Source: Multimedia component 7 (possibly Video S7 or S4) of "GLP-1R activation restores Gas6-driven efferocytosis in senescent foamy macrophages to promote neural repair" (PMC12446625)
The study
The authors study how mouse macrophages handle myelin debris after spinal cord injury, whether this changes their state and their clearance of dying cells (efferocytosis), and whether the GLP-1 receptor agonist exendin-4 or the protein Gas6 matters.

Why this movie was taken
It belongs to a set comparing macrophages under different treatments. Bone marrow-derived macrophages from C57BL/6 mice are co-cultured with mouse cortical neurons made apoptotic with staurosporine. The treatment here is not certain: most likely the untreated control, but a group given myelin debris (1 mg/mL, 12 h), with or without exendin-4 (400 nM, 24 h beforehand), cannot be ruled out. Imaging is label-free optical diffraction tomography, shown in greyscale; no fluorescent marker is used. Single panel. The printed clock runs from 00:00:00 to 01:20:00 (80 min); there are about 21 distinct frames, so roughly 4 min apart if evenly spaced. Scale bar 5 µm.

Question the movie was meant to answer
How does a macrophage in this condition interact with apoptotic neurons over 80 min, does it take any up, and if so when?

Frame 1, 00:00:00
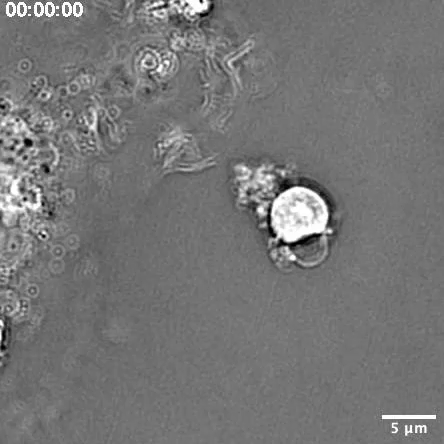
This co-culture probes efferocytosis, the clearance of dying cells. An apoptotic neuron normally exposes phosphatidylserine, which a macrophage recognises directly or through bridging molecules such as Gas6, the ligand that links it to Axl and MerTK. Actin then pushes membrane out around the corpse to form a cup, which closes into a phagosome that fuses with lysosomes. None of these molecules is labelled here; contrast comes from refractive index, so dense, protein-rich material looks bright.

The isolated body is most likely the apoptotic neuron: it has shrunk to a compact, very dense sphere about 5 µm across, with a pale, thin-walled bleb on one side and granular fragments clinging to the other, as expected after staurosporine. The macrophage probably occupies the opposite side, where a thick, granular cell body packed with small vesicles or droplets is cut off by the field edge. The folded, ridge-like structures between them look like ruffles on its thin, spread margin, and the nearest lie only about 2 µm from the neuron's fragments. I see no cup or clear contact yet, so the corpse appears to be outside the macrophage, within reach of its leading edge. The vesicles alone cannot tell us whether this cell received myelin.

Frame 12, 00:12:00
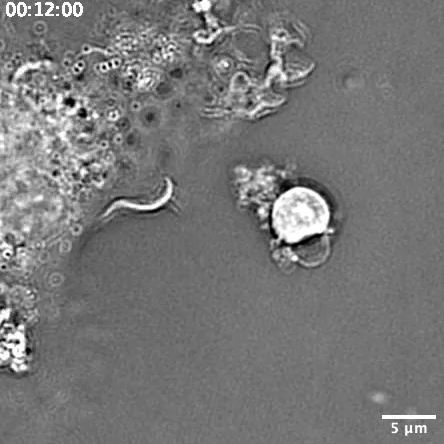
The macrophage is crawling toward the corpse's side of the field and probing ahead with its margin. Its granular, vesicle-filled body advances about 5 µm in 12 min, which strengthens the earlier identification of this cell. The ruffles are rebuilt between every frame, as expected if Arp2/3-driven actin is pushing up short-lived membrane folds. At 8 min they fan out toward the neuron, to within about 2–3 µm of its fragments. By 12 min the nearer part of the margin has drawn back or folded into one thick, curved ridge, while another ruffled lobe reaches alongside the neuron, level with its sphere but still about 4–5 µm clear of its fragments.

The neuron keeps its position to within 0.2 µm, and its density, bleb and fragments are unchanged, so I see no pulling, contact or cup. The approach could be guided by "find-me" signals such as nucleotides, but it could equally be undirected exploration. Some dark-centred vesicles are probably fluid-filled, perhaps macropinosomes formed by ruffling, though focus also affects how they look.

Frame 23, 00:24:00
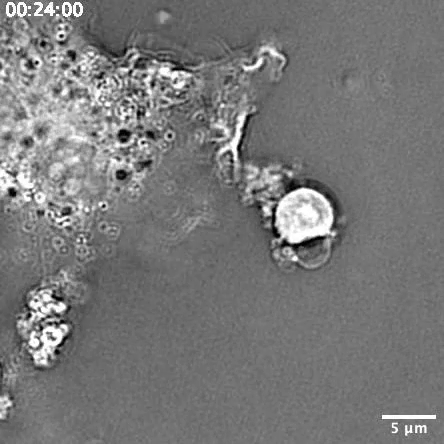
The macrophage has now visibly reached the corpse, although it may have been tugging on it earlier. It first drew back: by 16–20 min the lobe beside the neuron thinned and vanished, leaving only a short ridge near the cell body. Between 20 and 24 min it sent out a new ruffled lobe whose tip abuts the neuron's fragment cluster. Rapid retraction and regrowth suggest repeated actin-driven probing rather than a steady advance, while the granular body, with a smoother oval region that is probably the nucleus, kept moving closer.

The corpse rocks during this interval. By 16 min its sphere and fragments have shifted about 0.6 µm toward the macrophage, and by 24 min they have swung back about 1 µm, to just beyond their starting place, while the bleb moves only about 0.3 µm each way. The first shift could be a brief pull through membrane too thin to see, or fluid motion, and the second perhaps a push from the arriving lobe. The sphere and bleb stay intact and no cup surrounds them. Touching could let phosphatidylserine receptors engage, though overlap at different heights remains possible.

A dense clump on the upper margin drifted back to the cell body, and another moved with its lower flank. Both may be debris carried by the macrophage, but whether it is surface-bound or internalised is unclear.

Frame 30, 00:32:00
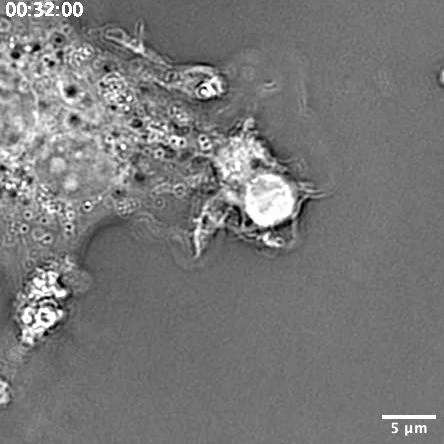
The macrophage has gone from touching the corpse to grasping it, and a phagocytic cup is probably forming. At 28 min a curved membrane fold arches over the fragment cluster onto the dense sphere, and faint sheet edges appear beyond it. By 32 min ruffles project from the sphere's far side, a thin outline skirts its lower edge, and a second ruffled lobe flanks it, while vesicle-bearing cytoplasm reaches the fragments.

The sphere moves about 3.5 µm toward the macrophage, while the nucleus, now clear with its nucleoli, barely shifts. So the corpse is being drawn in, replacing the slight push suggested earlier. Receptor-bound membrane coupled to actin flow and myosin contraction could provide this pull.

The pale bleb loses its clear outline; it may have collapsed, turned out of view or been covered. The sphere stays dense and compact, with no sign of digestion. Label-free contrast cannot show whether membrane encloses it fully, so I would call this capture, not completed uptake.

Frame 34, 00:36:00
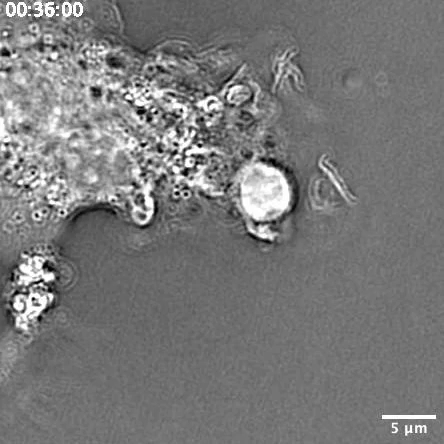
The macrophage is now spreading past the corpse while its cell body closes in behind. New ruffles rise about 2–6 µm beyond the sphere's far side and farther along the upper margin, so a thin lamella probably runs under or over the corpse. The nucleus, now less distinct, advances roughly 2 µm, while the sphere moves only about 1 µm toward it. Most of the closing distance therefore now comes from the macrophage's own advance, more than from pulling.

The neuron's granular fragment cluster is no longer distinct, and vesicle-rich cytoplasm fills the region beside the sphere. The fragments may have been engulfed piecemeal, dispersed or covered. The sphere remains dense and sits at the edge of the thick cytoplasm, with a bright scrap on its lower side, so I still cannot call its uptake complete.

The folds that flanked the corpse nearest the cell body have gone, and a looped fold appears farther back. Along the upper lobe, an oval body now lies within the advancing margin, perhaps debris or a macropinosome.

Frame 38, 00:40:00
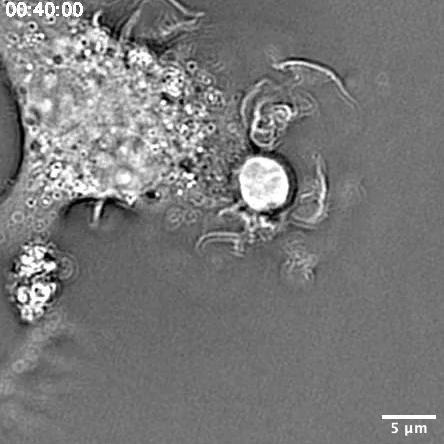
The macrophage is now bringing its rear forward while its thin front fans out around the corpse. A smooth, concave rear edge enters the field behind the granular body, as expected if myosin contraction pulls the trailing side in between adhesions. The vesicle-rich cytoplasm has not advanced at the front, and it thins near the sphere, so the body is gathering up rather than flowing over its target.

New ruffles partly ring the sphere: a coiled fold almost touching its upper side, a longer arc farther out, a curved fold on its far side and others below. Most stand 2–5 µm away, so they mark the lamella's active margin better than a tight phagocytic cup, and could be spreading under or around the corpse.

The sphere moves less than 1 µm, sideways rather than inward, keeping its size and density, so the pull has paused. Ragged fragments still cling beneath it, and uptake remains unproven. The oval body noted earlier is no longer recognisable; it may have been a transient fold rather than debris.

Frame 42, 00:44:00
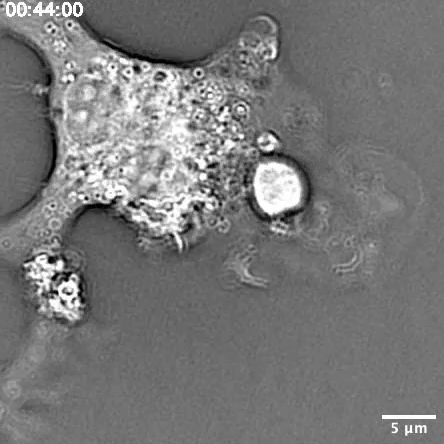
The macrophage is moving forward as a whole and now seems to be taking the corpse with it. Its rear edge advances about 3 µm, and smooth concave edges on the rear and both flanks suggest myosin tension strung between remaining adhesions. Ahead, a very thin lamella with faint arcs now reaches about 11 µm beyond the sphere, while the taller folds that partly ringed the corpse have gone or flattened.

The sphere reverses its earlier inward drift, moving about 1.4 µm in the macrophage's direction of travel as vesicle-rich cytoplasm closes against its near side. It could be membrane-bound and carried, or simply pushed. It remains dense, so I see no digestion, and closure is still unproven.

A compact body about 2 µm wide replaces the coiled fold above the sphere, perhaps a macropinosome or a neuronal fragment. Fewer fragments remain below it.

Two oval regions with nucleolus-like spots now move forward together, so this macrophage may be binucleate; the earlier notes assumed one nucleus.

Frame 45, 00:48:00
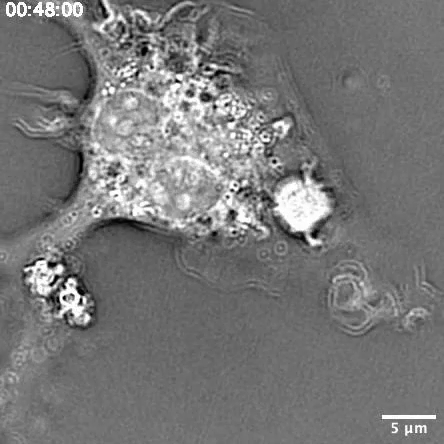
The macrophage is hauling itself forward with the corpse moving in step. The rear edge, both nuclei and the sphere all shift about 2.5–4 µm the same way. The corpse lies ahead of the cell body, so it could be carried on attached membrane or simply pushed, and the matched movement alone does not separate these. Wavy strands trail from the rear, probably retraction fibres left where adhesions resisted the pull.

The sphere has lost its smooth outline. It is angular, with short spikes above and below and a broken dark rim, so membrane is probably gripping and tensing its surface, which gives some support to carrying. It is still dense, and a closed phagosome cannot be confirmed.

The front has turned: the lamella straight beyond the sphere has withdrawn, while large looped ruffles rise lower down. New thin sheets also fill the concave upper flank and spread below the body, and straight lines ahead of the body suggest actin bundles or a taut edge.

Two clear nuclear outlines with nucleoli strengthen the binucleate reading. The debris on the lower tail barely moves, so it is not travelling with the cell body.

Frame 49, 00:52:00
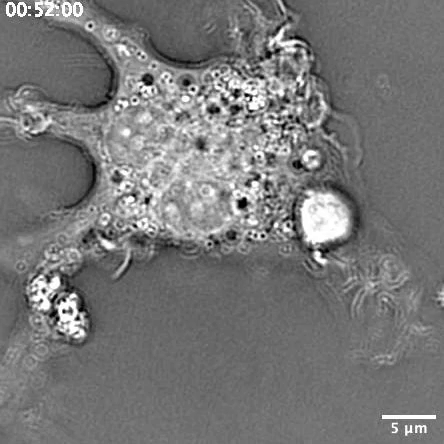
The macrophage is gathering its body behind the corpse, and the corpse's surface is smooth again. The lower nucleus and the sphere both advance about 2.5 µm, continuing the joint movement. The spikes above the sphere have gone and its dark rim is more even, so the membrane grip inferred at 48 min has either relaxed or wrapped more closely. Granular cytoplasm lines the near side and the cell margin meets the far flank, but a bright scrap still protrudes below. Uptake is therefore more plausible but not proven, and the unchanged size and density show no digestion.

Nearby, the angular 2 µm body is probably the one that is now round, with bright contents and a dark vacuole beside it. It could be a fragment sealed in a small phagosome.

The upper flank and lower sheet have withdrawn, leaving taut concave edges, while ruffling concentrates at the upper front and in fine folds beyond the corpse. The rear strands now join a broader process with a folded tip, so some were probably part of a trailing tail rather than simple retraction fibres.

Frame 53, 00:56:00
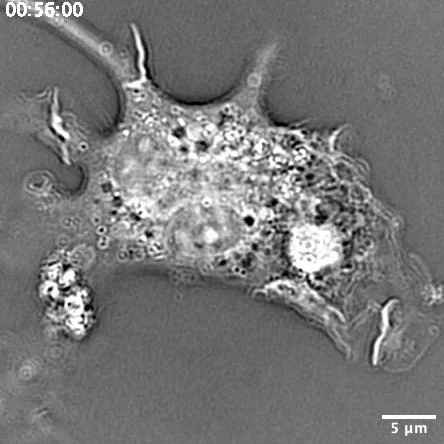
The macrophage's cytoplasm now appears to enclose the corpse, though this may be spreading over or under it rather than uptake. Vesicle-rich cytoplasm, previously only on the near side, now borders the corpse all the way round, and the margin lies several micrometres beyond it. The scrap protruding below is no longer recognisable, and the corpse has moved about 1.5 µm closer to the lower nucleus while both shifted with the cell. Closure of a phagosome cannot be seen in this contrast, and an unsealed corpse on top of, or beneath, the spread cell would look the same.

The corpse is still dense and similar in size, but its dark rim is broken and its edge scalloped, with small rings over it. These may be vesicles pressed against a phagosome, perhaps including lysosomes, or vesicles in cytoplasm lying at another height; digestion is not evident.

The macrophage has also changed direction. Its upper-front ruffles have withdrawn, leaving taut concave edges and a thin process, while a thick fold and flat lamella advance along the lower front. The small round body is no longer distinct, and the tail debris still lags behind.

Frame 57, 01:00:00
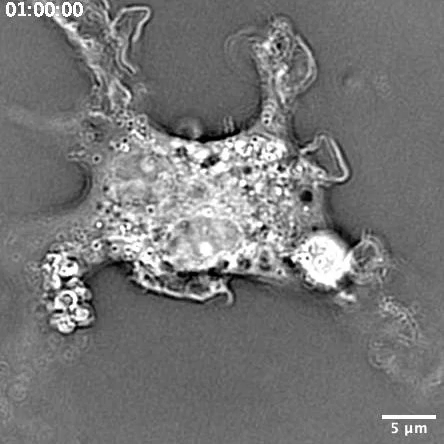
The macrophage has withdrawn its front and left the corpse at a corner of the cell. The apparent enclosure has therefore not lasted, so cytoplasm around the corpse in this view is not proof of uptake. The lamella that spread beyond the corpse has pulled back about 5 µm or more, leaving faint folds and a small ruffled lobe. Cytoplasm now covers only the corpse's inner side. Its outer face bulges from the margin, and a scrap shows below it again.

The lower nucleus barely shifts, while the corpse moves about 1.5 µm outward. It could lie in a phagosome under a thin membrane, or the earlier cytoplasm may simply have passed over or under an unsealed corpse. It stays firmly associated, dense and similar in size, with no sign of digestion.

The macrophage has redirected its protrusion rather than stopped: ruffles crown the two upper processes, a looped fold rises at the upper front, and another sheet emerges below the lower nucleus. Deeper concave edges between them suggest myosin tension. The tail debris remains nearly stationary.

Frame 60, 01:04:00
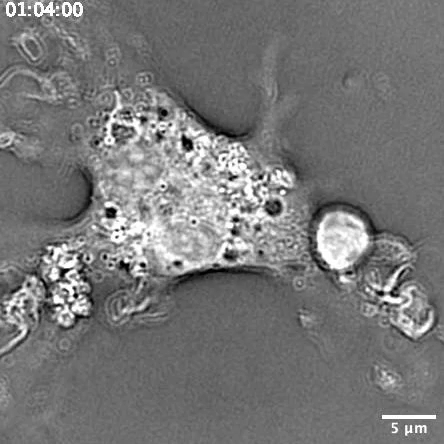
The macrophage is pulling its body away from the corpse. Its lower nucleus retreats about 1.5–2 µm while the corpse shifts about 2.5 µm outward and upward, so their separation grows by roughly 3 µm. The corpse is smooth and round again, with a nearly unbroken dark rim and no vesicles over it. Only thin, tapering cytoplasm reaches its near side, so it was probably not sealed in a phagosome when cytoplasm surrounded it. A thin enclosing membrane can't be excluded, because the dark rim may be partly optical.

Contact probably persists: a vigorously ruffling lobe rises just beyond the corpse, presumably fed by a lamella passing under or around it. The corpse is close to its starting density and size, so there is no sign of digestion.

The cell's polarity is shifting too. The upper-front process shrinks to a faint strand and its looped fold is gone, while ruffles spread along the rear and beside the tail debris, though a neighbour could contribute there. A dark vacuole near the front now looks slightly larger, possibly a swelling or fusing macropinosome.

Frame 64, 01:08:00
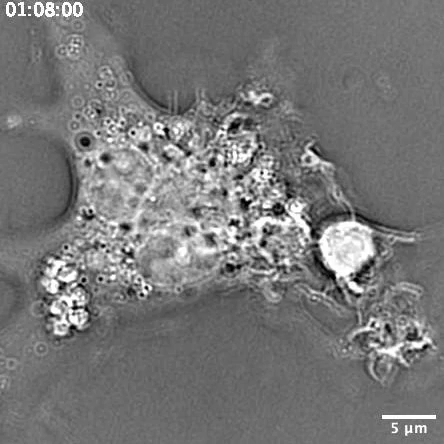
The macrophage is spreading again while its body keeps backing away from the corpse. Both nuclei retreat about 2 µm and the corpse moves about 1 µm outward, so the gap widens as at 64 min. But the taut upper-front and lower edges have given way to thin, folded lamella, as expected if actin-driven protrusion now outpaces contraction there. The nuclei and a line between them are also clearer, perhaps because the cell has flattened.

This new membrane runs along both flanks of the corpse to the ruffling lobe beyond it. A thin strand meets the corpse's top, and straight fibres extend past it, so contact has strengthened rather than ended. The corpse's lower rim is broken again beside a clinging scrap, but no cup is evident, and its density and size argue against digestion.

At the rear, ruffles have been replaced by a broad, vesicle-bearing process, so the cell is extending at opposite ends. The stationary tail debris is now bordered by cytoplasm. The enlarged front vacuole is no longer distinct, leaving its swelling unconfirmed.

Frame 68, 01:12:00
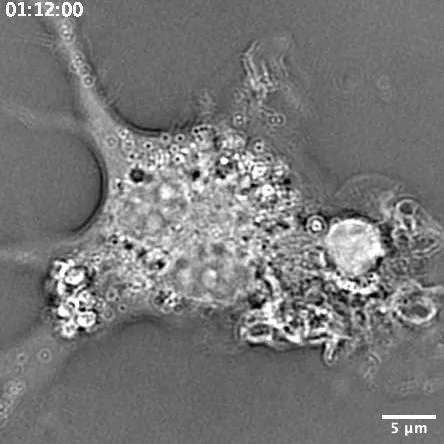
The macrophage has reversed its retreat and is surging back onto the corpse. Both nuclei and the concave rear edge advance about 3–4 µm, while the corpse moves less than 1 µm, so the gap narrows mainly because the cell body comes forward. The broad rear process noted at 68 min has narrowed to a thin, vesicle-bearing tail, so it did not become a second front. Rear contraction is probably squeezing cytoplasm forward as actin rebuilds the leading margin.

Granular cytoplasm again reaches the corpse's near and lower sides, and a beaded crescent now hugs its underside where the scrap clung. This could be a partial phagocytic cup, or vesicles and fragments pressed against it. Thick ruffles pile up along the lower front, loops rise beyond the corpse and a thin arc spreads above it. The corpse's rim is less even and it looks slightly greyer, but its size is similar and its upper face still looks exposed, so renewed engagement is clear while uptake is not.

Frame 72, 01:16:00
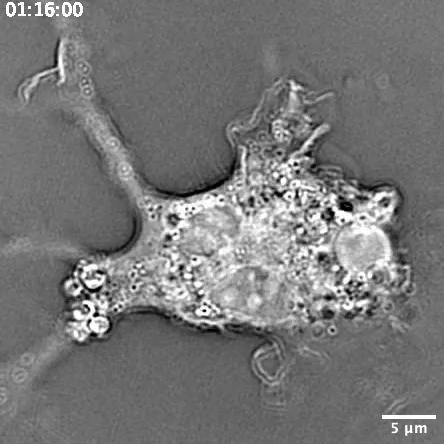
The macrophage has flowed around the corpse again and now nearly surrounds it. Its body kept surging: the nuclei advanced about 3.5–6 µm while the corpse moved less than 1 µm, so the cell came to its target rather than dragging it in. Granular cytoplasm and vesicles border the corpse on most sides, with a small ruffled margin beside its lower far flank. Part of its far face still lies directly at the cell's edge, so enclosure looks less complete than at 56 min. This may be engulfment or a deep, open cup, and phagosome closure can't be seen directly.

The corpse has lost its dark outer rim and looks clearly greyer, with a thin bright border. Cytoplasm in place of medium around it could remove the dark rim, but does not readily explain the greying: cytoplasm surrounded it at 56 min without dimming it, and some dimming was visible at 72 min. A focus or height change, or real dilution of its contents, remains possible. Its size is similar, so the fading need not mean digestion. Dark vacuoles beside it may be macropinosomes.

The beaded crescent and thick lower ruffles have gone, perhaps folded into the advancing body. Deep concave edges and a stretched tail suggest strong rear contraction, and the tail debris now moves forward about 1 µm.

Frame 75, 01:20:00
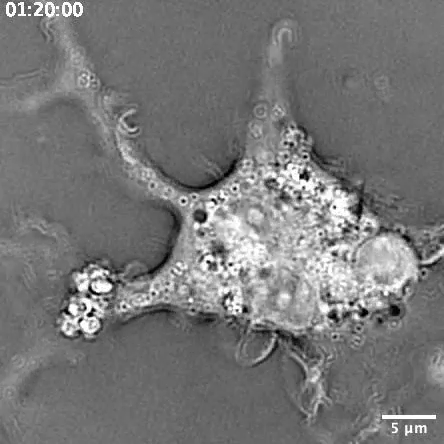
The macrophage is still crawling forward and the corpse now travels with it, which fits uptake but does not prove it. Rear edge, nuclei and corpse all advance about 2.5–3.5 µm the same way, whereas at 76 min the body flowed up to a nearly stationary target. Granular cytoplasm still wraps the inner side, but the ruffled margin beside the far flank has largely gone and the corpse bulges from the front, with a single fold just beyond it. As at 60 min, it could lie in a phagosome under a thin membrane, or be held in an open cup and pushed.

The corpse stays greyer and looks mottled. At about 5.4 µm it is slightly wider than at 76 min but close to the roughly 5.2 µm it measured at the start, so its width gives no good evidence of swelling. It has not broken up, so digestion is not evident by the end.

The upper ruffled lobe has collapsed into a slender process with a curled tip, while new folds rise below the lower nucleus. The tail debris stays behind as its connecting stalk narrows.

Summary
Efferocytosis requires a macrophage to find, grip, wrap and digest a dying cell. In other work, exposed phosphatidylserine, directly or through Gas6 and Axl/MerTK (PMC5686386), triggers actin-driven wrapping; none of these molecules is visible here. The macrophage crawled toward a compact, dense body, most likely the apoptotic neuron, while its ruffles repeatedly extended and withdrew. The corpse rocked slightly toward it at 16–20 min, visible contact with the neuron's fragments followed at about 24 min, and the corpse was drawn inward by 32 min. By 36 min, the bleb and most fragments were no longer recognisable, whether engulfed, dispersed or covered.

From 44 to 52 min, cell and corpse moved together. Cytoplasm bordered the corpse all round at 56 min, but by 60–64 min the cell body had drawn back, leaving a smooth, dark-rimmed corpse at its tip. The macrophage spread again at 68 min, surged forward by 72 min and nearly surrounded the corpse at 76 min. At 80 min the corpse, greyer but close to its starting width, bulged from the advancing front. Digestion was not evident.

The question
The movie answers partly. It clearly shows prolonged, dynamic interaction: approach, contact by about 24 min (possibly overlap at different heights), capture by 32 min, joint movement at 44–52 min, partial withdrawal at 60–64 min and renewed engagement from 72 min. Uptake of the main corpse is possible but unproven. There are two candidate times. Enclosure looked more complete at 56 min but did not last. At 72–76 min the dark rim disappeared and cytoplasm embraced the corpse again, but part of its far face stayed at the cell's edge, and more of it was exposed at 80 min. An open cup, or a phagosome under thin membrane, would fit both episodes. One cell of uncertain treatment cannot show whether myelin, exendin-4 or Gas6 changes this behaviour.

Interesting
1. Capture did not commit the macrophage to uptake: almost 50 min after grasping the corpse, and after one apparent enclosure and retreat, it still had no demonstrably closed phagosome. Cup closure may be limited by receptor signalling, membrane supply or competition with migration. In other phagocytes RhoA activity rises briefly at the cup just before ingestion (PMC5380344). The retreat is clear; its cause is a guess. Imaging a membrane label, F-actin and a pH-sensitive corpse dye, with Gas6 or MerTK blocked, could test this.

2. The corpse became greyer from 72 min and most clearly at 76–80 min, but its final width (about 5.4 µm) was close to that at the start (about 5.2 µm). Surrounding cytoplasm alone is a poor explanation, because the corpse stayed bright when enclosed at 56 min. Dilution, early processing or a change in height or focus remain possible, and I have low confidence in processing. Quantitative three-dimensional refractive index could measure volume and dry mass, alongside a lysosomal marker.

3. A clump of refractile spheres stayed at the tail, moving only about 3 µm from 52 to 80 min while the lower nucleus advanced roughly 12 µm. It could be debris that is adherent, poorly recognised or being shed. The lag is clear; its identity and location are not. Labelled neurons, annexin V and a membrane-impermeant dye could distinguish these possibilities.

